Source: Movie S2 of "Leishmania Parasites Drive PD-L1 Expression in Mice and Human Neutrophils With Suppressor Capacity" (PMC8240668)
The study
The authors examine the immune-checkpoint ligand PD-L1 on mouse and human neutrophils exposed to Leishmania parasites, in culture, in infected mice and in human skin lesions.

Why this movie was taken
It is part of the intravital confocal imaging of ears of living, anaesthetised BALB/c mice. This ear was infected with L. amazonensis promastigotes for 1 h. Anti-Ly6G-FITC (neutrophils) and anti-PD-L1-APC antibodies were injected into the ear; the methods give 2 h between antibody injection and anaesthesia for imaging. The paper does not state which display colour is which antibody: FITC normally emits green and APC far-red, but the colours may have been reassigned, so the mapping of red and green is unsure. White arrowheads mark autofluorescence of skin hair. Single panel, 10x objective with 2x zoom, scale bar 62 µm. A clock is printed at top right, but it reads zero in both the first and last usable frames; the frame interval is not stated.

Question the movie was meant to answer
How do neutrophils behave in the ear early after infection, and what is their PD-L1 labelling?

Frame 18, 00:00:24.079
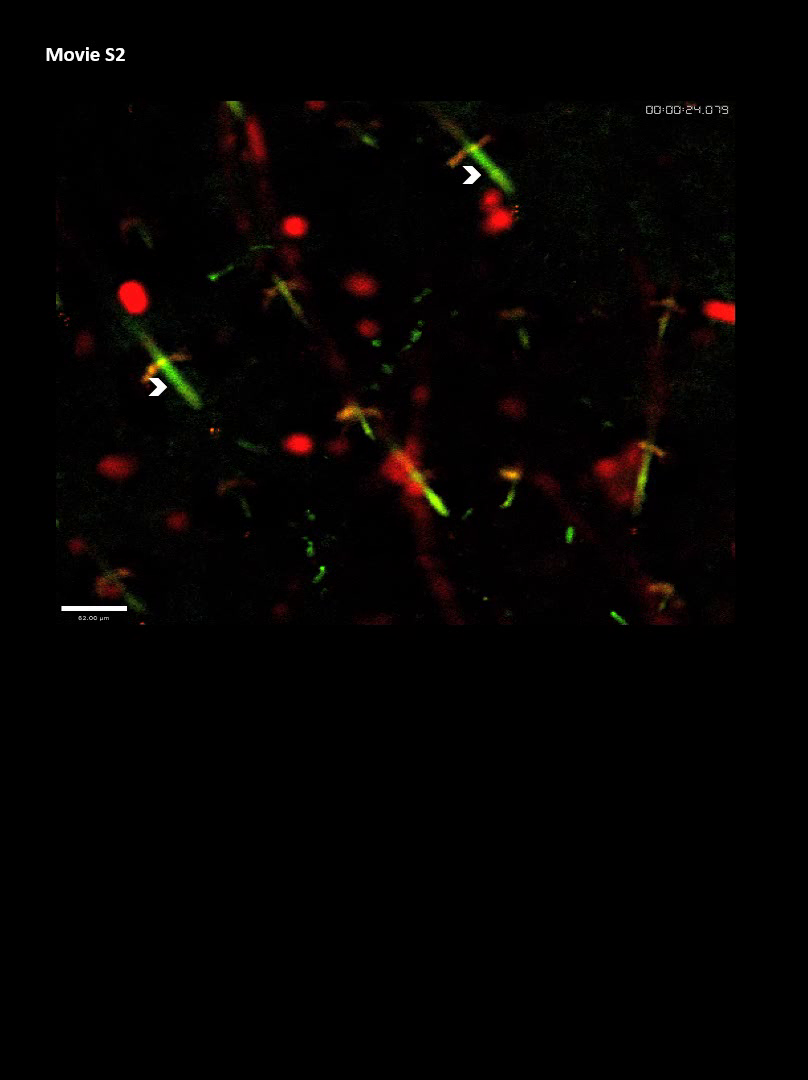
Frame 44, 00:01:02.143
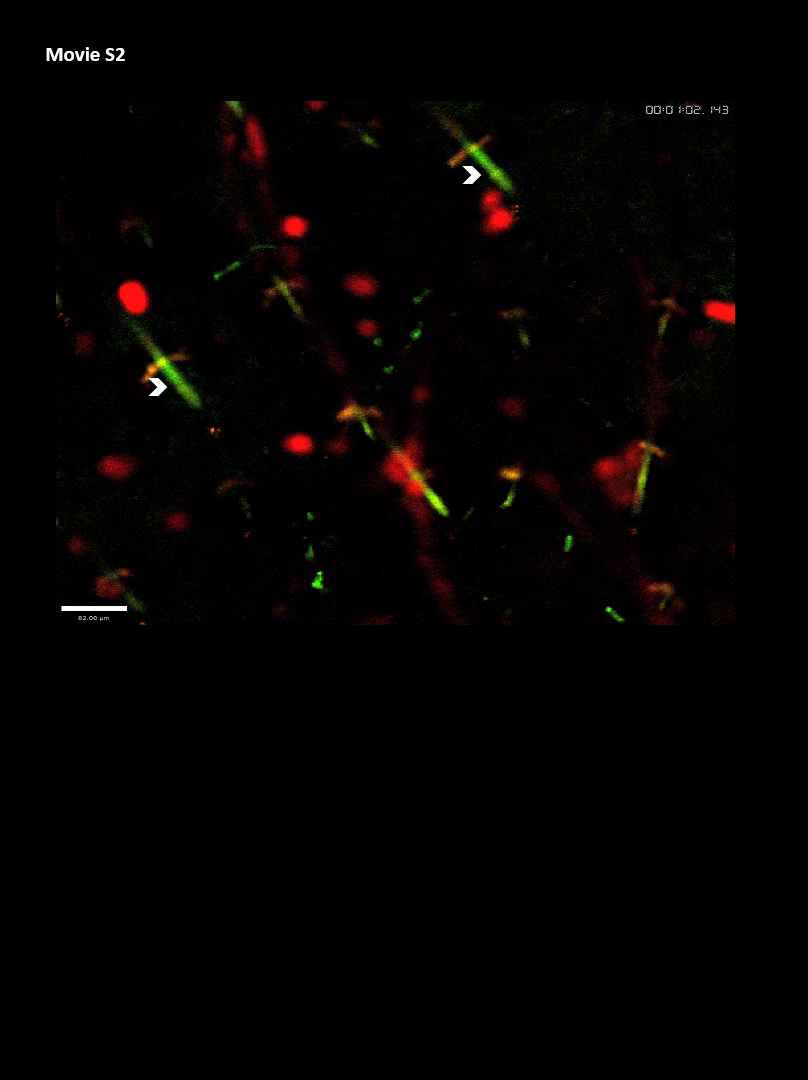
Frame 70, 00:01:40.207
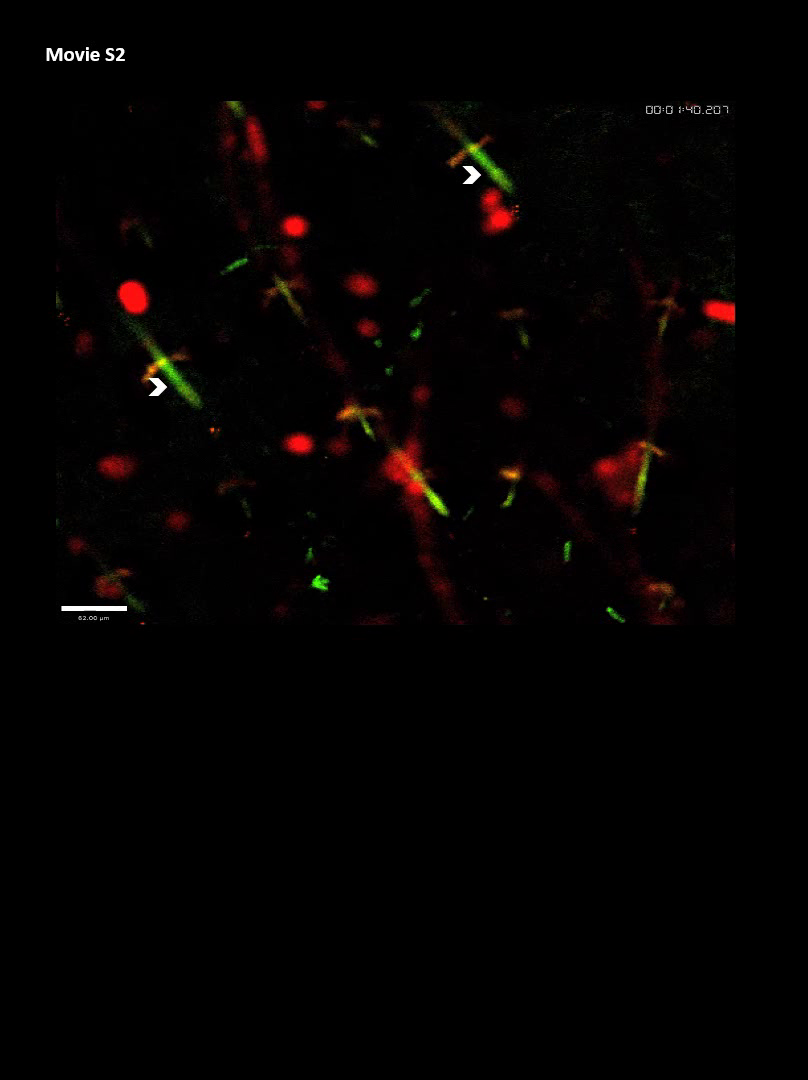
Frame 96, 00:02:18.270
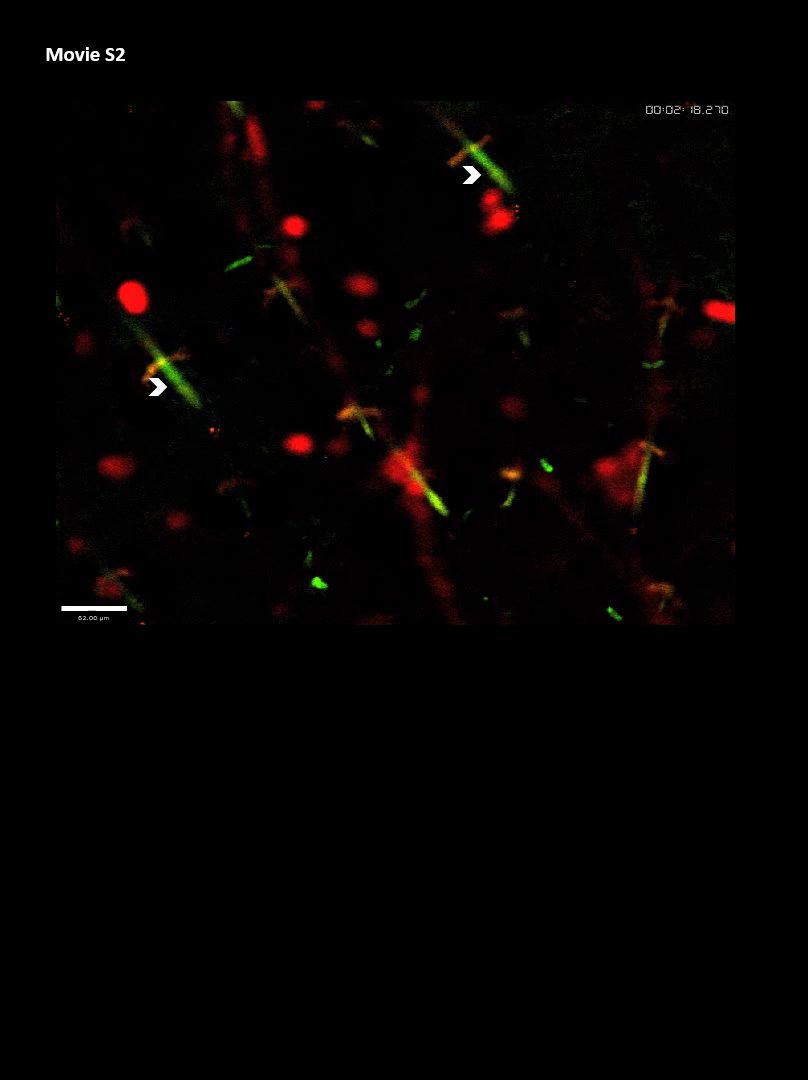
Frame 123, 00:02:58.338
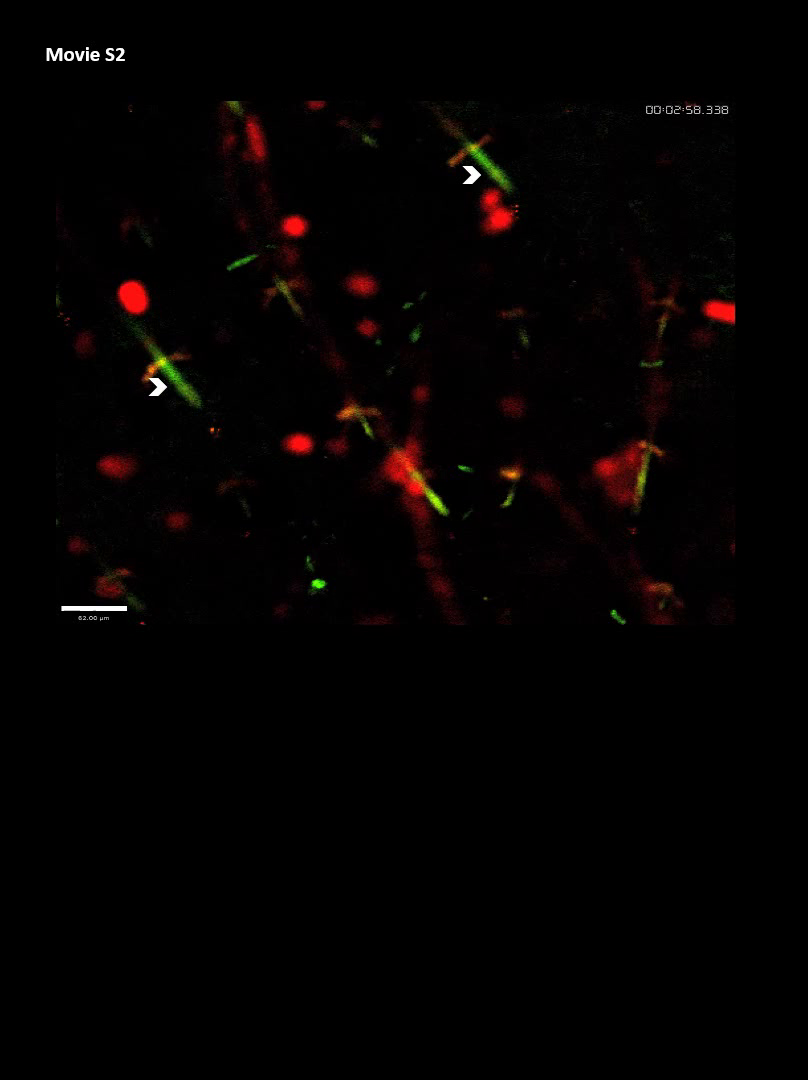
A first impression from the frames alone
A single spot repeatedly gains cells, packs them into a ball, comes apart and releases label. Seen: the body becomes broad at 0:26, gains label again at 1:36, is a compact bright ball by about 2:42-3:06, resolves into separate pieces by 3:16, is reached by a creeping neighbour by about 3:50, and loses its brightest part at 4:24. Known: capillary branch points and adhesive endothelium can hold leukocytes. Inference: a local trap holds a small transient cluster that can disassemble within minutes, unlike a self-amplifying swarm. The incoming paths are only partly visible, so the link between passing cells and the gains is not proven.

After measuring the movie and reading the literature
Drifting neutrophils join and leave a creeping knot
In one freshly infected mouse ear, a small knot of two or three neutrophils gained two cells' worth of label in sudden steps, tightened into a ball, separated again and lost its brightest body, all within about five minutes.

What cannot be tested comes first. There is no vessel dye, depth series or uninfected movie, so whether this group sits in a capillary, how many cells it holds, and whether Leishmania matters are all open. The evidence is one group, two gains and one loss, in one ear.

The sequence itself is real. Bleach-corrected Ly6G label at the site jumps from 0.80 to 1.87 at frame 20 and from 1.99 to 2.80, then 3.16, at frames 67-71. Each time an extra elongated body appears beside the earlier one. The bodies tighten into a ball of about 12 by 13 um, the size of two or three neutrophils. They split abruptly at frame 131 with little label lost, and at frame 181 the brightest body goes (2.27 to 1.01). The field does not move and the hairs fade smoothly.

The first reader could not link passing cells to the gains. A moderate link exists: before 2 of 2 gains, a body to the upper left is seen and then vanishes at the acquisition of the gain. If it is the same body, it travelled at 90-100 um/s, which is flow and not crawling. Chance matches run at 1.3-3.2% depending on the detection limit, but the pattern was noticed before testing and fails at a strict limit. No image shows a body in between, the upstream bodies were dimmer than the gains, and one upstream position was brighter earlier in the movie.

The fixed 'local trap' is weaker. Movie S1 shows the same field at lower zoom. The same group is parked upstream and then creeps along its path while the S2 site stays empty. It packs and stretches there without lasting gain, so packing alone says nothing about arrivals, and one body passes without being held. I favour a moving plug, at about 60%. A fixed sticky point within S2 (16%) and pure depth changes (18%) remain.

The source paper uses these movies only to say circulating neutrophils lack PD-L1; Supplementary Figure 11 shows stills and confirms green as Ly6G. The nearest paper opened reports neutrophils arresting directly in capillaries of infected mouse skin, deforming, crawling and blocking them; lung clusters are known to grow as circulating cells stop. What is left as new is one group followed through two gains and one loss beside a Leishmania inoculum, with its cause untested. Interest is modest.

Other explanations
1. Constant cell number, label changing by depth only: about 18%. For: one optical plane; upstream bodies dimmer than the gains; the final loss is from a single plane. Against: 2 of 2 gains coincide with an upstream body vanishing, inside 2 s, with an unmoved neighbour 20-30 px away.

2. A fixed local trap (branch, sticky endothelium, unseen parasite): about 16%. For: both arrivals show the same upper-right limb, and the leading edge stays at y 586-591 after frame 20. Against: site empty throughout S1; the group creeps in from upstream. Not excluded, since S2 alone fits it.

3. Extravascular swarm or clustering: about 4%. Against: implied speeds too fast for crawling, two or three cells, no growth after frame 71.

4. Encoding, stage or splice artefact: <2%.

5. Anti-Ly6G cross-linking or effects on adhesion, as a cause rather than a denial of the observation: untested and not excluded.

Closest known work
Nearest: PMC4192594 (opened), Harding 2014, mouse skin near S. aureus beads. Same: labelled neutrophils adhere directly from the stream in capillaries, become sausage-shaped, crawl, are often several in one capillary, and capillaries are occluded. Differs: bacteria, labelled vessels, population counts. Left as new: one group followed through 2 gains and 1 loss, beside a Leishmania inoculum; in the passages read that paper does not follow a group this way.

PMC8089477 (opened by keyword): lung intravascular clusters enlarge as circulating neutrophils stop after E. coli. Differs: lung, bacteria, no release within minutes in the passages read.

PMC8302578 (opened by keyword): L. major skin neutrophil recruitment and swarming; no capillary catch-and-release found.

Not opened, abstract openings only: PMC8754422, PMC11710767, PMC8962364 (brain capillary stalls by neutrophils/leukocytes), PMC7660907 (early L. major IVM).

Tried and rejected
Drift, stage jump, fading and keyframe artefacts: rejected.

Whole-field step scan: 3 sites pass; only this one has two gains. The scan missed this site's final loss, so it is a floor, not a census.

My earlier claim that all three upstream positions peaked only at the telling acquisitions was too strong: (430,225) was brighter in frames 1-13. It holds in raw signal for (445,247) and (478,185).

Limit test on the upstream link: both gains are preceded at limits 600, 1,000, 2,000 and 2,250, with chance 3.2, 1.9, 1.3 and 1.3% by circular shift; neither at 4,000. Random pairs that also need the two bodies within 60 um give 0.1-0.2%, but that condition was set after seeing the data.

Isotropic S1 alignment was poor (r 0.39); the anisotropic fit was accepted after an overlay.

S1: 0 lasting gains in the group; one passing body at frames 264-276 not held. No transient near the three upstream positions in S1 either, so S1 neither repeats nor refutes the link.

Lost body: a dim spot at (553,299) from frame 181 carries 1,589 of 8,589; route unknown.

